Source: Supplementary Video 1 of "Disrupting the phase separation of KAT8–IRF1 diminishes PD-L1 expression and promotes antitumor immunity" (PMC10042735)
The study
The authors investigate how the acetyltransferase KAT8 and the transcription factor IRF1 act together in human tumour cells to control the immune checkpoint protein PD-L1, and which parts of the two proteins matter for their behaviour in cells.

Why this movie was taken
It is the mCherry channel of an optoDroplets assay in living HEK293T cells. Red shows IRF1 amino acids 115–325 (containing a region predicted to be disordered) fused to mCherry and Cry2, a protein that self-associates under blue light. A companion construct is KAT8 amino acids 1–68 fused to mEGFP and Cry2; constructs were expressed separately or together. Companion videos show the mEGFP and merged channels, so this cell probably carries both, but the caption does not say so. Cells were illuminated with a 488-nm laser every 10 s and imaged every 10 s on a spinning disk confocal microscope. Single panel; the printed clock runs from 0 to about 5 min. No scale given.

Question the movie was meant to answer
Does the distribution of the red fusion protein change during repeated blue-light illumination and, if so, how, when and where?

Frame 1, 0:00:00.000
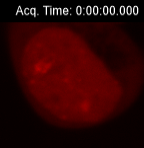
This living HEK293T cell holds most of its IRF1(115–325)–mCherry–Cry2 in the nucleus, where the fusion is largely dispersed before the illumination series takes effect. mCherry signal fills the oval nucleus well above the dim surrounding cytoplasm. That fits the fragment, which lacks essentially the whole N-terminal DNA-binding domain (the first 115 residues) but, from other work, keeps the nuclear localization signal (117–141) and the cofactor-binding IRF-association domain (200–262) [PMC7819612].

Full-length IRF1 is an interferon-induced transcription factor that activates genes including the one for PD-L1. Here its predicted disordered region is tested for self-association. Blue light excites Cry2's flavin and makes it oligomerize, so many IRF1 fragments are brought together. If these attract one another weakly, they should condense into droplets while the surrounding pool thins. The companion mEGFP movie shows the KAT8(1–68) fusion in this same nucleus, so the partner is present and could join or promote condensation; both carry Cry2.

The starting state is not perfectly uniform. One irregular, brighter patch lies near the nuclear edge, a smaller one toward the far end, and a few faint foci lie between. KAT8(1–68) marks the same patches and is excluded from a dark oval beside the larger one, possibly a nucleolus, so that patch may abut a nucleolus rather than fill it; without a marker this is a guess. New foci must be judged against this baseline.

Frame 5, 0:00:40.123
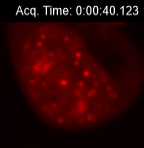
The IRF1 fragment condenses into many nuclear foci within 40 seconds of the start of illumination. Small, faint foci are already scattered through the nucleus at about 10 s. Distinct foci rise from about six to nearly thirty by 30–40 s, and their share of the nuclear signal in this plane from about 2% to 16%. The nucleoplasm dims by some 17% while the nucleus as a whole loses about 9%, so roughly half of the dimming is probably mCherry bleaching and the rest fits a dispersed pool feeding the foci. Light-activated Cry2 clustering probably raises the fragment's local valency enough to drive this. In other work mCherry–Cry2 alone stayed largely diffuse in HEK293T cells [PMC13604679], which hints that the attached region matters, but without that control here the shares of IRF1 and KAT8 are unknown.

One of the brightest foci grows where a faint central one already lay, suggesting some assemblies are seeded. Two close neighbours at 20 s look elongated together at 30 s and form one round focus at 40 s, consistent with liquid-like fusion, whereas another pair moves apart. A bright focus near the nuclear edge fades by 40 s, perhaps leaving the focal plane. The irregular patches persist, and the protein-poor cytoplasm shows no clear foci, as expected if condensation needs a threshold concentration.

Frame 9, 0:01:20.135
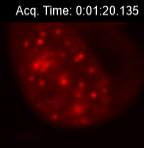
The IRF1 condensates move from rapid appearance to growth of those already present, with occasional merging. The number of distinct foci stays near its 40 s level, while their share of the nuclear signal rises from about 16% to 22% and the nucleoplasm falls faster than bleaching explains, so continued recruitment is probably the main source of growth.

Two touching foci in the half of the nucleus away from the large patch become one brighter, round focus by 50 s, and it stays single, which strengthens the case for liquid-like fusion. A second pair first drifts apart, then approaches and touches at 70 s, but is still a dumbbell at 80 s. Another focus looks double at 60 s and has shortened by 80 s. Coalescence therefore seems to vary in speed; the lingering pair may be more viscous, held by chromatin, or merely overlapping in depth.

The irregular patch near the nuclear edge also intensifies, by about a quarter once bleaching is allowed for, suggesting that it accumulates the fragment too, although a focal shift could contribute. One formerly bright focus dims and broadens as it moves, with no visible merger, so it is probably leaving the focal plane. The cytoplasm still forms no clear foci.

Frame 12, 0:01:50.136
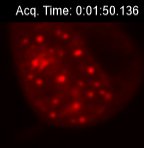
The IRF1 condensates keep growing, and merger speed varies between pairs. Two neighbours beyond the large patch, separate at 80 s, are replaced by one larger, brighter round focus at 90 s. It carries about the signal of both partners combined, as expected if they fused and relaxed within one imaging interval. The dumbbell that first touched at 70 s stays two-lobed through 100 s, turning as a unit, then becomes one bright oval by 110 s. That makes mere overlap in depth less likely and suggests a delay before coalescence, perhaps from chromatin holding the two apart or from slow rearrangement of Cry2-crosslinked protein.

Other foci brighten without a visible partner. The one near the nuclear edge that jumps between 90 and 100 s is the focus that blurred at 50 s: it narrows as it brightens, so it has mostly returned to the focal plane, though it now holds about half as much signal again as at 40 s and probably grew meanwhile. Several others sharpen at 110 s, through recruitment, out-of-plane fusion or focus. The large irregular patch stays lobed while droplets round up, so an underlying nuclear structure probably shapes it.

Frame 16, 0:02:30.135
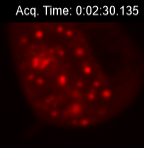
The IRF1 condensates now change mainly by relaxing, meeting and moving. Their number has been nearly constant since about 40 s, so nucleation ended early; the dispersed pool, corrected for bleaching, is levelling off near three quarters of its starting level, as expected if it approaches a saturation concentration rather than running out. Both bright ovals present at 110 s are round by 120 s, as expected if surface tension reshapes them; this supports liquid-like behaviour even after the delayed fusion. The central one stays round through 130 s, then stretches along a different axis at 140 s and remains elongated at 150 s. A round droplet should not elongate by itself, and its total signal rises by about a fifth at 140 s, so it has probably met a partner from above or below the focal plane.

A close pair near the nuclear edge, a sharp small focus beside a broader, blurred body, appears as a single focus by about 130 s, is dim and broad at 140 s and bright and round at 150 s. The partners were in different focal planes, so they may have fused or merely overlapped, and the late brightening need not mean growth. Another close pair remains separate, showing that proximity alone does not ensure fusion.

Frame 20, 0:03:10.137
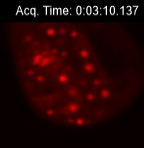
The IRF1 condensates are now in a slow phase of relaxation and movement, with little sign of further growth. The central droplet, elongated at 150 s, tilts at 160 s, is nearly round by 170 s and round and bright by 180 s. Its signal also falls back to about its level before it elongated, so the partner has more probably slid out of the focal plane than merged, although single-plane images cannot exclude a merger that relaxed under surface tension. A dim lobe beside a droplet near the nuclear edge also disappears by 170 s, leaving a round focus, possibly a small fusion.

Elsewhere, neighbours approach without merging. One bright droplet travels toward another along the nuclear periphery, and two large ones near the opposite edge close about a quarter of their separation yet stay apart. In that second pair, one sharpens as the other broadens and dims, so they are probably shifting in depth rather than exchanging material. A faint focus seen from 160 s stays dim, so new nucleation is at most rare. The large patch remains lobed; the smaller patch swings between an elongated and a compact shape. The cytoplasm still shows no clear condensates.

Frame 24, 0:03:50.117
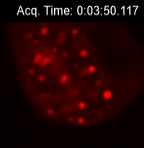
The IRF1 condensates continue a slow phase of encounters and motion, with one probable late fusion. The large droplet at the nuclear edge brightens sharply and lengthens at 210 s, then is round by 220 s. Its signal is up by nearly half and still high at 230 s, with little change in width, so it probably gained material from a partner above or below, although movement into focus could contribute. Its side-by-side neighbour does not merge into it: that focus stays apart and fades into a blur, so it probably leaves the focal plane.

The smaller irregular patch resolves into two parts: by 210 s a compact, round droplet stands at one end and a dim, diffuse streak trails away from it. The droplet had probably lain over or against the streak and has now separated from it or come into focus.

Contact or near contact again fails to guarantee fusion: two droplets farther along that edge nearly touch at 200 s, then move apart by 220 s. The central droplet, round through 210 s, is oval by 230 s without gaining signal, perhaps from an overlapping partner or local chromatin constraint. Dim, diffuse foci beside existing droplets are probably drifting in from depth, so they are weak evidence for new nucleation. The large patch stays lobed.

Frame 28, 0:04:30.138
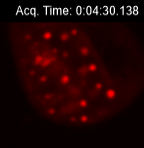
The IRF1 condensates still meet one another more than four minutes into illumination, but no fusion is secure. Two dim neighbours at the end of the nucleus beyond the large patch, separate at 230 s, form an elongated body by 240 s that is still two-lobed at 250 s, keeps a faint tail at 260 s and is a single, nearly round focus by 270 s. Fusion with relaxation over 20–30 s would look like this. However, one partner had drifted in from out of focus, and the body's axis turns between frames, so the two may simply have lined up in depth. The rounding alone cannot separate these readings.

The central droplet stretches further at 240 s, is round by 250 s and slightly oval again at 270 s without a lasting gain in signal, so repeated overlap with a neighbour in depth or deformation by chromatin is more plausible than another fusion. Most other droplets only drift or flicker in brightness, probably through focus. The large patch stays lobed, the droplet that separated from the smaller patch stays round, and the cytoplasm remains free of clear condensates.

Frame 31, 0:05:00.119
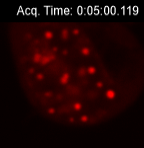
The IRF1 condensates remain stable but mobile at five minutes, and two that looked single now show two lobes. The central droplet lengthens step by step from 270 s and is pinched by 300 s, its peak brightness falling as the lobes separate while its total signal rises slightly. Another, at the end of the nucleus beyond the large patch, is nearly round at 270 s, two side-by-side lobes at 280 s, and still elongated along a turned axis at 300 s. Surface tension should not split a resting droplet, so these are probably unfused neighbours, stacked in depth and now swinging side by side, or partners stuck together without coalescing. Chromatin lying between them could keep them apart; in simulations of nucleoli the chromatin network slows coalescence in this way [PMC8613291].

The pairs that merged early and then stayed single remain the better fusion evidence. Distinct foci number about the same as at 40 s, but they hold about 30% of the nuclear signal in this plane, up from about a quarter at 150 s, so slow recruitment has continued while mCherry bleached. Several other droplets shift position, without clear new foci; the large patch is still lobed and the cytoplasm has no clear condensates.

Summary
The IRF1(115–325)–mCherry–Cry2 fusion starts largely dispersed in the HEK293T nucleus, with a few pre-existing patches and faint foci. Blue light makes Cry2 oligomerize, which probably raises the fragment's valency until weak attractions condense it. Faint foci are scattered through the nucleus by about 10 s. Distinct foci reach nearly thirty by 30–40 s, and their number then stays about constant. The nucleoplasm dims, partly because mCherry bleaches (about 40% of nuclear signal is lost by 300 s); corrected for that, the dispersed pool falls to about three quarters by 150 s and then changes little. The share of nuclear signal in foci rises from about 2% to 16% at 40 s, 26% at 150 s and 31% at 300 s.

From about 50 to 130 s existing condensates grow, mainly by recruitment with a few mergers. Some neighbours become one round focus within 10 s, whereas one touching pair takes about 40 s. From about 150 s the condensates mostly drift, change focus and meet neighbours, often without merging; one droplet at the nuclear edge gains signal at 210 s and keeps it. By 300 s the central body and another beyond the large patch show two lobes, so their apparent late mergers were probably overlaps. The large patch brightens early but stays lobed, the smaller one resolves into a round droplet and a dim streak by 210 s, and the cytoplasm forms no clear condensates.

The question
Yes: the fusion redistributes from a mostly diffuse nuclear pool into discrete, mobile nuclear condensates, and this movie answers how, when and where clearly at the descriptive level. The 0, 10 and 40 s frames show onset; 50–130 s show growth, with the best fusion evidence at 50, 90 and 110–120 s; 150–300 s show persistence.

It only partly answers whether the condensates are liquid. Rounding, and a 90 s merger whose product holds about both partners' signal, support this, but single-plane imaging and the two-lobed bodies at 300 s limit it. The companion mEGFP movie shows KAT8(1–68) in the same cell, entering the same foci from about 10 s. Because both proteins carry Cry2, neither movie separates IRF1, KAT8 and Cry2 contributions; that needs each construct alone and Cry2-only cells. It shows one cell and no light-off recovery.

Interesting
First, some condensates touch for tens of seconds without becoming one. Their contents may be gel-like, or chromatin may hold them apart. I am moderately sure of the contacts, less of the cause. Fast 3D imaging, FRAP at early and late times, and a chromatin label would test this.

Second, the large irregular patch gains signal until about 110 s but never rounds. The fragment may be accumulating on an existing nuclear structure. KAT8(1–68) shares it but avoids a dark oval beside it, so it may border a nucleolus. I am fairly sure of the shape, unsure of its identity. Nucleolar, PML-body and speckle markers, plus z-stacks, would resolve it.

Third, a bright condensate grows where a faint central focus lay at 0 s, and the cytoplasm stays clear. Pre-existing sites may seed assembly, while low concentration or missing nuclear partners may prevent it in the cytoplasm. Confidence is low for seeding. Tracking more cells would test it; a version lacking its nuclear localization signal, expressed at matched cytoplasmic levels, would separate concentration from compartment.

